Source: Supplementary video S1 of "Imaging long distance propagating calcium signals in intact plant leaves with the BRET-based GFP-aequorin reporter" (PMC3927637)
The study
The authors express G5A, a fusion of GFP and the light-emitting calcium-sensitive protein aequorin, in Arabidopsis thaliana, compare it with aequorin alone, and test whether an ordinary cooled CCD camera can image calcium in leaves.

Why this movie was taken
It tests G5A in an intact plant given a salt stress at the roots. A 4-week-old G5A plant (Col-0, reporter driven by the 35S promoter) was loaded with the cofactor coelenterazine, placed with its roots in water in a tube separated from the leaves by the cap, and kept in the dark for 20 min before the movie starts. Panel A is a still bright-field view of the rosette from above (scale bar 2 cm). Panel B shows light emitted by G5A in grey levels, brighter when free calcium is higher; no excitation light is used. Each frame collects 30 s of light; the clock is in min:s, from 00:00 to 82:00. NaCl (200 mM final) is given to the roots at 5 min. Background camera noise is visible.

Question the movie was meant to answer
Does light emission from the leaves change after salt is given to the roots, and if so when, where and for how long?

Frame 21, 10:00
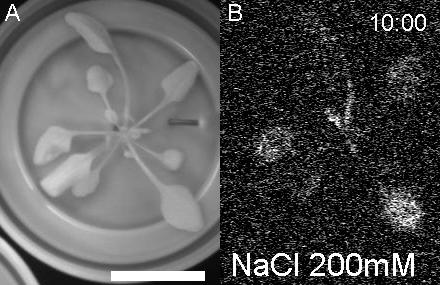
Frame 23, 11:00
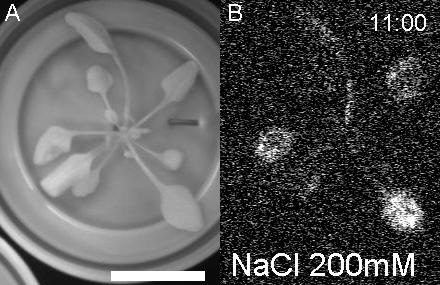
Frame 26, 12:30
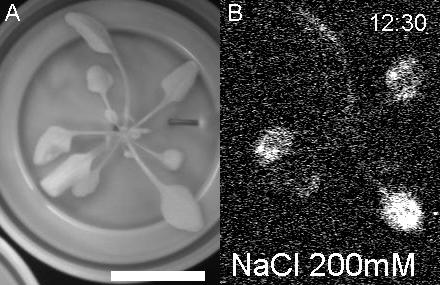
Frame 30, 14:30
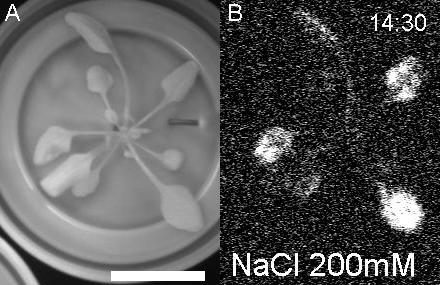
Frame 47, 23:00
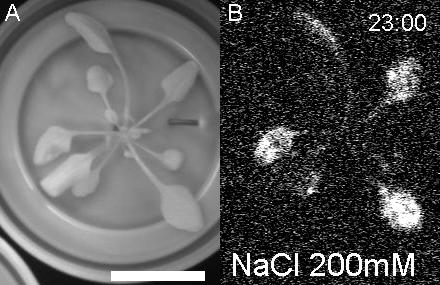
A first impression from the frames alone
Blades begin the strong second calcium rise without a visible calcium wave along their petioles. Seen: in the first phase, petiole light precedes blade light. In the second, the large blade brightens from 10:00-11:00 to saturation while the middle of its petiole stays dark. The left-hand blade is bright many minutes before a thin petiole trace appears (junction about 23:00, toward the stem from about 26:00). The first wave shows that the large leaf's petiole could emit. Inference: the second phase is probably delivered by something that does not itself raise petiole calcium much, such as xylem tension or solutes acting on blade cells. Spent petiole reporter is the main alternative.

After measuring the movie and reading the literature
Half the blades lead stalks in slow rise
After salt reaches the roots, the first quick calcium signal mostly runs up the leaf stalks into the blades, but in the slow second rise 4 of 8 measured leaves on two plants brighten in the blade before the stalk, while 2 show no clear order and 2 have stalk light with or before the blade.

The tests this claim most needs cannot be run here: there is no osmotic control, no girdling, no discharge of leftover reporter and no sensor that is not used up. What carries the second signal is therefore untested. Only the order of light in blades and petioles can be judged, and it splits.

Salt at the roots gives two responses in mature leaves. In S1 the first runs up the petioles and into the blades within a minute. The second rises slowly from about 9:30. I measured eight leaves in two intact plants. In four the blade clearly leads its petiole. In S1, left and upper-right blades reach half their rise at about 13 min and their petioles at 22.5-24 min. In S2, left and right petioles lag by 1-2.5 min. In two more S2 leaves the lag is 0-1 min, too small for 30 s frames.

Two leaves go the other way. The top leaf carries a visible second wave outward along its petiole, before its blade. The large leaf, one of the reader's two examples, has a faint petiole signal (mid-petiole z 5.9) that appears with or before its blade, stem end first. The reader's 'stays dark' is wrong there; for the left leaf it is right, apart from a stem-side piece blurred by a bright young leaf.

The blade lead is not saturation: unsaturated blade pixels keep it in the four leaves. It is not spent reporter in S1: the upper-right petiole later emits up to +93 after a near-saturating first wave, and the left petiole was hardly discharged, yet stays silent at 10-15 min and lights later. It is not scatter, since these petioles peak 10-15 min after their blades, nor a dark-onset response.

The best reading for the four leaves is a vascular cue acting mainly on blade cells. Slower petiole cells, or a weak petiole wave below the clipped display, remain almost as likely. The large and top leaves favour a petiole wave.

The paper reports the slow rise but not this order. Its Figure 8D already shows, in a detached leaf, a vein gap without signal and a backward wave. Transported cues read out by local calcium are established, and root salt gives hydraulic and calcium waves in potato. What is left as new is narrow: blade lead in the slow phase, 4 of 8 leaves, two plants. The main 2014 paper on salt waves could not be opened.

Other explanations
1. Weak petiole wave, partly below the display. For: large and top leaves show one, zero clipping. Against: left petiole +3.0 +/- 1.6 beside a blade at +74; one frame at 9:30 (+18 to +22) coincides with spill from a young leaf, so a brief front is not fully excluded. 35% for the 4 leaves; most likely for large and top.
2. Petiole cells respond later or less to the same cue, with no travelling signal. For: low resting light; late petiole peaks. Against: nothing decisive. 35% for the late petiole light.
3. Spent petiole reporter. For: first wave is very bright in large, top and upper-right petioles. Against: upper-right petiole (first wave up to +217) later gives up to +93; top petiole re-lights within 3 min; left petiole, little discharged (+24 to +43), is silent at 10-15 min and then gives about +30 to +43. Rejected for these 3 leaves. Not needed to explain silence in the large leaf, which is not silent; may make it faint.
4. Display saturation making blades look early. Tested: S1 left and upper-right and S2 left and right keep a blade lead; S2 upper-left and down do not keep a clear one.
5. Scattered blade light. For: fading gradient beside S2 blades. Against: S1 left and upper-right petioles peak 10-15 min after their blades. Under 5% there; possible near blade ends.
6. Dark-onset calcium rise (Figure 5). Against: 4 h dark loading plus 1 h dark recovery; baseline slopes -0.5 to -1.1 per min before salt, +11 to +32 at 10-13 min. Under 5%.

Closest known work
Nearest: PMC3927637 (opened; the source), Figure 8D: gap and backward wave in a detached leaf. Left as new: blade lead in the slow phase of intact plants, 4 of 8 leaves.
PMC9586480 (passages opened): vascular calcium waves explained by bulk flow of amino acids; includes 200 mM NaCl on cut cotyledons. Same: a transported cue read out by local calcium. Differs: wounding, calcium visible along the vessel.
PMC12054841 (passages opened): poroelastic model; xylem pressure equilibrates almost at once, tissue over about 400 s. Differs: wounding model; it argues the pressure change alone is unlikely to cause the reported calcium signals.
PMC10816847 (passages opened): potato; root salt gives hydraulic and calcium waves. Differs: calcium in stem only.
PMC5601289: search listing only.
Choi et al. 2014, salt-induced calcium waves, cited there, was not in the open collection and is unchecked.

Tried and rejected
Withdrawn from my first version: a general reversal of direction along petioles (order not resolved beyond the blade end), and 'three S2 leaves' as clear support (2 of 4 after the saturation test). S2 half-rises in a check were capped at the window start; replaced by a check. An upper-right path missed the petiole by about 4 pixels and was redone. Petiole/blade ratios between phases were dropped because of saturation. Spread speed is not quoted. Early S2 blade spots at 5:30 come before petiole light but could be touch or movement at injection; not tested.

